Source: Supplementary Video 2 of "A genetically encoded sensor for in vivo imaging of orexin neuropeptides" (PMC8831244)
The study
The authors build OxLight1, a fluorescent sensor for orexins (hypothalamic neuropeptides linked to wakefulness), by inserting circularly permuted GFP into the human type-2 orexin receptor. They test it in cultured cells, brain slices and living mice.

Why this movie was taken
It belongs to the two-photon experiments on head-fixed mice waking from isoflurane anaesthesia. Neurons in layer 2/3 of the somatosensory cortex express OxLight-ctr (AAV, synapsin promoter), a control version of the sensor with two point mutations designed to abolish orexin binding. A companion movie shows OxLight1 under the same protocol. This is a single field of view in one greyscale channel, where brightness is green sensor fluorescence (920 nm excitation). Isoflurane is on for the first minute, then switched off while imaging continues and the mouse is allowed to recover. Images were acquired at 5 Hz; the printed clock runs from 0 to about 425 s. Scale bar 50 µm.

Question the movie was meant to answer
Does the fluorescence of the control sensor change across the field between anaesthesia and recovery, and if so how, when and where?

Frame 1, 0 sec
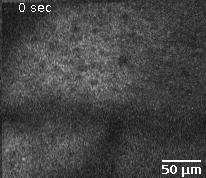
Layer 2/3 neurons of the somatosensory cortex carry OxLight-ctr, a type-2 orexin receptor with circularly permuted GFP built in. In the working sensor, orexin binding shifts the receptor's helices and the linked GFP brightens. Here two mutations should prevent binding, so the protein should stay at its basal glow whatever the peptide level. Orexin comes from lateral hypothalamic neurons whose axons reach the cortex; other work shows that they are quiet under anaesthesia and active around waking. The experiment asks whether emergence alters the signal without orexin binding, through blood volume, vessel diameter, brain movement, pH or bleaching.

At 0 s isoflurane is on, and this frame sets the anaesthetised baseline. Sensor in the membranes of densely packed dendrites and axons probably makes the diffuse, grainy neuropil glow, while the dark spots roughly 10 µm across fit cell bodies, whose nuclei and cytoplasm hold little membrane sensor, although some could be small vessels cut across. The broad dark band and its branch below the brightest neuropil are probably shadows of overlying blood vessels, because haemoglobin absorbs light; isoflurane typically dilates such vessels. Neuropil is brighter on one side, which may reflect uneven expression or optical access, and one frame cannot reveal orexin release.

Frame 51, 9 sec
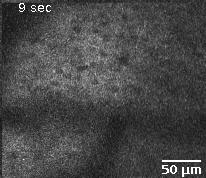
The cortex stays in its anaesthetised baseline. Neuropil OxLight-ctr climbs by about 2–3% over the first several seconds and then levels off. Nothing has been done to the animal yet and the whole field changes together, so this is probably the imaging system settling rather than biology. A steady glow is expected here, both because orexin neurons should be largely quiet and because the mutated receptor should not respond to peptide, so this interval cannot separate the two.

The same cells and vessels stay in view, and spots that sharpen and fade from moment to moment do so mostly through photon noise. A thin dark streak is already present in the bright neuropil, about 20–25 µm long, and is probably a capillary segment, whose blood carries no sensor. The broad vessel shadow and its branch keep their widths, though their blurred edges would hide a small change. This steadiness is the reference for judging any change once isoflurane is switched off at about 60 s.

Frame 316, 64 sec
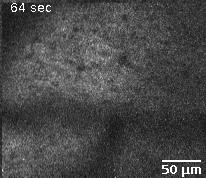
The cortex is still effectively anaesthetised. Isoflurane went off only about four seconds ago, and the drug must leave the lungs, blood and then brain tissue, which usually takes from tens of seconds to minutes. From about 10 s to here, neuropil OxLight-ctr holds its glow to within about 1% when averaged over several seconds, across bright and dim neuropil alike, so bleaching under this illumination is negligible so far.

The tissue in focus is equally stable: averaged over tens of seconds, the cell bodies, the probable capillary segment and the largest dark spot keep the same positions and contrast, so the patchiness that differs between single frames is photon noise rather than a depth shift. The largest dark spot is about 12 µm across. The vessel shadow and its branch keep their widths. Anaesthetised cortex therefore gives a flat baseline in which even a change of a few percent should stand out once arousal returns.

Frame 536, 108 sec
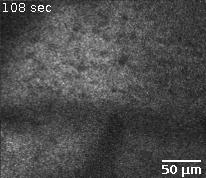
The cortex has begun to brighten. Neuropil OxLight-ctr stays at baseline until about 85 s, then rises from about 88–93 s, roughly 30 s after isoflurane was switched off, and is about 4–5% above baseline at 108 s. The gain is uneven: the bright neuropil farthest from the vessel band has risen about 9%, while a strip flanking the band has hardly changed. Because the receptor should not bind orexin, the likelier causes are physical or vascular. Dilated vessels above the plane may be constricting as the drug clears, so that haemoglobin absorbs less light; in other two-photon work inert GFP brightens and dims with vessel calibre (PMC12119086). Tissue movement, pH and residual peptide binding remain possible.

Movement is indeed starting. From about 75 s the thin strip that image registration leaves along the margins narrows, so the brain has probably shifted by a micrometre or so. One flank of the branching vessel shadow dims by about 2% near 95–105 s while its surroundings brighten, which could be a brief widening or a sideways shift of the shadow. Neither arousal nor orexin release is measured.

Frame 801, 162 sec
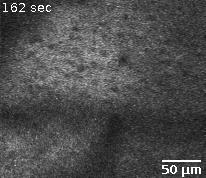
Neuropil OxLight-ctr completes a first step up and then holds: the field is about 6% above its anaesthetised baseline by 110–120 s and stays at roughly 5–7% up to 162 s, about 100 s after isoflurane was switched off. The bright neuropil farthest from the vessel band is about 13% up, whereas the strip flanking the band remains at baseline. Peptide reaching a working sensor would be expected to brighten it broadly; such sharp local differences fit changing absorption by vessels above the plane, or tissue movement, at least as well.

The tissue plane has also changed slightly. Compared with the first 90 s, cell bodies stand out a little more on average and the fine pattern of the field differs modestly, although the same cells remain recognisable. A depth shift of a few micrometres at about the time of the rise is the simplest explanation, and it could itself supply some of the added light by moving the plane into brighter or less shaded neuropil. The branch shadow does not narrow, so the large vessels that cast these shadows give no sign of constriction.

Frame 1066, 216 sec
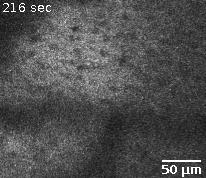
The cortex brightens a second time. Neuropil OxLight-ctr sags slightly to about 4.5–5% above baseline near 165–183 s, then climbs from about 185 s and is close to 9–10% up at 216 s, about 156 s after isoflurane was switched off. The bright neuropil farthest from the vessel band leads again at about 20%, while the strip flanking the band still shows no gain. A rise that pauses, dips and resumes looks more like changing physiology or position than steady drift of the microscope, but the movie cannot say whether blood, movement or pH drives it.

Tissue structure shifts with this second step too. The capillary segment seen since the start keeps its core, and a faint extension toward the largest dark spot becomes clearer, as does a dark stretch on its other side. This connection makes the largest spot, about 12 µm across, more likely a vessel cut across than a cell body. A shift of a few micrometres in depth would bring the extension into the plane. The vessel shadows show no narrowing.

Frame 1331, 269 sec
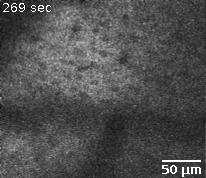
Neuropil OxLight-ctr has reached a plateau, about 9–10% above its anaesthetised baseline, and holds there to 269 s, about 209 s after isoflurane was switched off. The regional pattern is kept: the bright neuropil farthest from the vessel band stays about 25% up, the centre of the bright neuropil about 10%, and the strip flanking the band about 1–2% below baseline. A receptor that cannot bind orexin should not do this through peptide, so the sustained gain is probably a recovery effect on light transmission or on tissue position, though residual binding is not excluded and waking is not shown.

The tissue now sits still in its shifted plane. The capillary segment and its faint extension toward the largest dark spot persist with steady contrast, so variation in its length or tilt between single frames is noise. The largest spot keeps a diameter of about 12 µm. The vessel shadow and its branch do not narrow. If they belong to venules, this is expected, because isoflurane dilates cortical arterioles but not venules in mice (PMC11568297).

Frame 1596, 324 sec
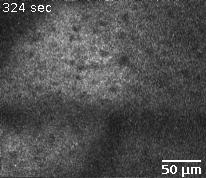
Neuropil OxLight-ctr keeps its raised plateau, about 10% above the anaesthetised baseline, with no further step up to 324 s, about 264 s after isoflurane was switched off. The dimmer neuropil alongside the bright area edges up to about 11–13%, while the bright neuropil farthest from the vessel band stays near 25% and the strip flanking the band stays slightly below baseline. With much of the drug probably exhaled, the effect outlasts the transition itself, which fits a lasting change in blood volume, pH or tissue position better than a brief movement as the animal stirs.

The cells in focus change little. Dark spots in the bright neuropil, probably cell bodies, stay a little clearer than under anaesthesia, and the capillary segment keeps its contrast throughout, so its faintness in single frames near 279 s is noise. The vessel shadows show no narrowing; the branch shadow if anything looks slightly broader than at baseline. Large-vessel constriction is therefore not what this movie shows, although smaller or more superficial vessels could still have constricted.

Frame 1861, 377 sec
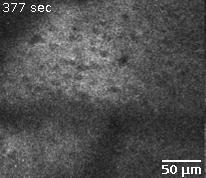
Neuropil OxLight-ctr still holds its plateau, about 10% above the anaesthetised baseline, at 377 s, about 317 s after isoflurane was switched off. The regional differences persist, with the largest gain still in the bright neuropil farthest from the vessel band and none in the strip beside the band. A control sensor that stays brighter this long shows that emergence can alter green fluorescence by an amount worth correcting for, even when the receptor is designed not to bind orexin; waking and peptide release are still not measured here.

The brain has shifted sideways again. Toward 377 s a thin strip appears along one margin of the field, suggesting that registration is moving the image by about 1–3 µm, which could reflect the recovering animal or slow drift. The plateau does not jump when the strip appears, so sideways shift of this size has little direct effect on brightness. The capillary segment and the cell bodies keep their contrast, and the vessel shadows do not narrow.

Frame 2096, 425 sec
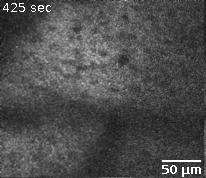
Neuropil OxLight-ctr ends the recording about 9% above its anaesthetised baseline, about 365 s after isoflurane was switched off. It is near 10–11% at 380 s and eases by one or two percent toward 425 s; slight bleaching, movement or partial reversal of the cause could each explain this. The bright neuropil farthest from the vessel band remains about 25% up and the strip flanking the band about 1–2% down. Across the anaesthesia-to-recovery protocol the control is therefore not flat. The mutations should remove orexin binding, so the change is probably vascular, positional or chemical, but peptide arrival was not measured and residual binding cannot be excluded from this movie alone.

The cells stay recognisable. The probable cell bodies and the capillary segment persist, and their changes between single frames stay within noise and slight focal movement. Edge strips remain at 425 s, so registration is still correcting small displacements, but they do not show that movement is increasing. The vessel shadows show no narrowing.

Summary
Layer 2/3 neurons in somatosensory cortex carry OxLight-ctr, an orexin receptor linked to circularly permuted GFP and mutated so that peptide should not bind. Its glow fills the neuropil. Dark spots are probably cell bodies or cross-cut vessels, and the broad dark band with its branch is probably the shadow of overlying vessels. Orexin release is suppressed by isoflurane and recovers when the drug stops, as OxLight1 shows in the basal forebrain (PMC13197912), so a working sensor would be expected to brighten on recovery.

Under isoflurane (0–60 s), after a few seconds of settling, the glow held steady to within about 1%. It stayed there until about 85 s, then rose in two steps: to about 6% by 110–120 s, with a slight dip near 165–183 s, and to about 10% by 220 s. It held near 10% and ended at about 9%. The bright neuropil farthest from the vessel band gained about 25%, while a strip beside the band lost about 1–2%. The fine structure shifted slightly with both steps, fitting a small depth change, and the same cells stayed in view. A probable capillary segment was present throughout. Neither arousal nor orexin release was measured.

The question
The control sensor does change between anaesthesia and recovery. Its fluorescence rises about 10% over most of the field, starting about 30 s after isoflurane is switched off and reaching a plateau about 160 s after. The size varies from place to place, from about 25% to a slight loss, so a uniform change in detector gain does not explain it.

The change is modest beside the companion OxLight1 movie, where the field gains about 36%, passes 2% only near 157 s and is halfway up near 235 s, against about 109 s here. The different size and timing suggest that most of the OxLight1 signal is not this background effect, but these are single fields, and the displayed percentages depend on each movie's black level. The movie does not identify the cause: vessel absorption, tissue depth, pH or residual binding.

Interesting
1. The control brightens when it should be silent. Less light absorbed by vessels above the plane is one explanation: in mice expressing inert GFP, two-photon signals vary with vessel calibre and differ from place to place (PMC12119086), but the rise at locomotion onset there averaged only about 1%, so the effect here would have to be larger. My confidence is low to moderate. Imaging an orexin-independent red protein alongside the sensor, with an orexin receptor blocker, would separate optics from residual binding.

2. The tissue plane shifts slightly near 90–110 s and again near 190–220 s, about when the brightness steps up, and registration strips move from one margin to the opposite one by the end. Depth shift may cause part of the rise, or both may follow returning muscle tone and blood flow. I am moderately sure of the shift and unsure of its share. Volumetric imaging and an electromyogram would test this.

3. The large vessel shadows do not narrow, and the branch if anything looks broader, although isoflurane typically dilates arterioles. They may be venules, which isoflurane does not dilate in mice (PMC11568297), or blurred edges may hide the change; my confidence is low. Vessel diameters measured with a plasma dye and an arteriole label would decide.

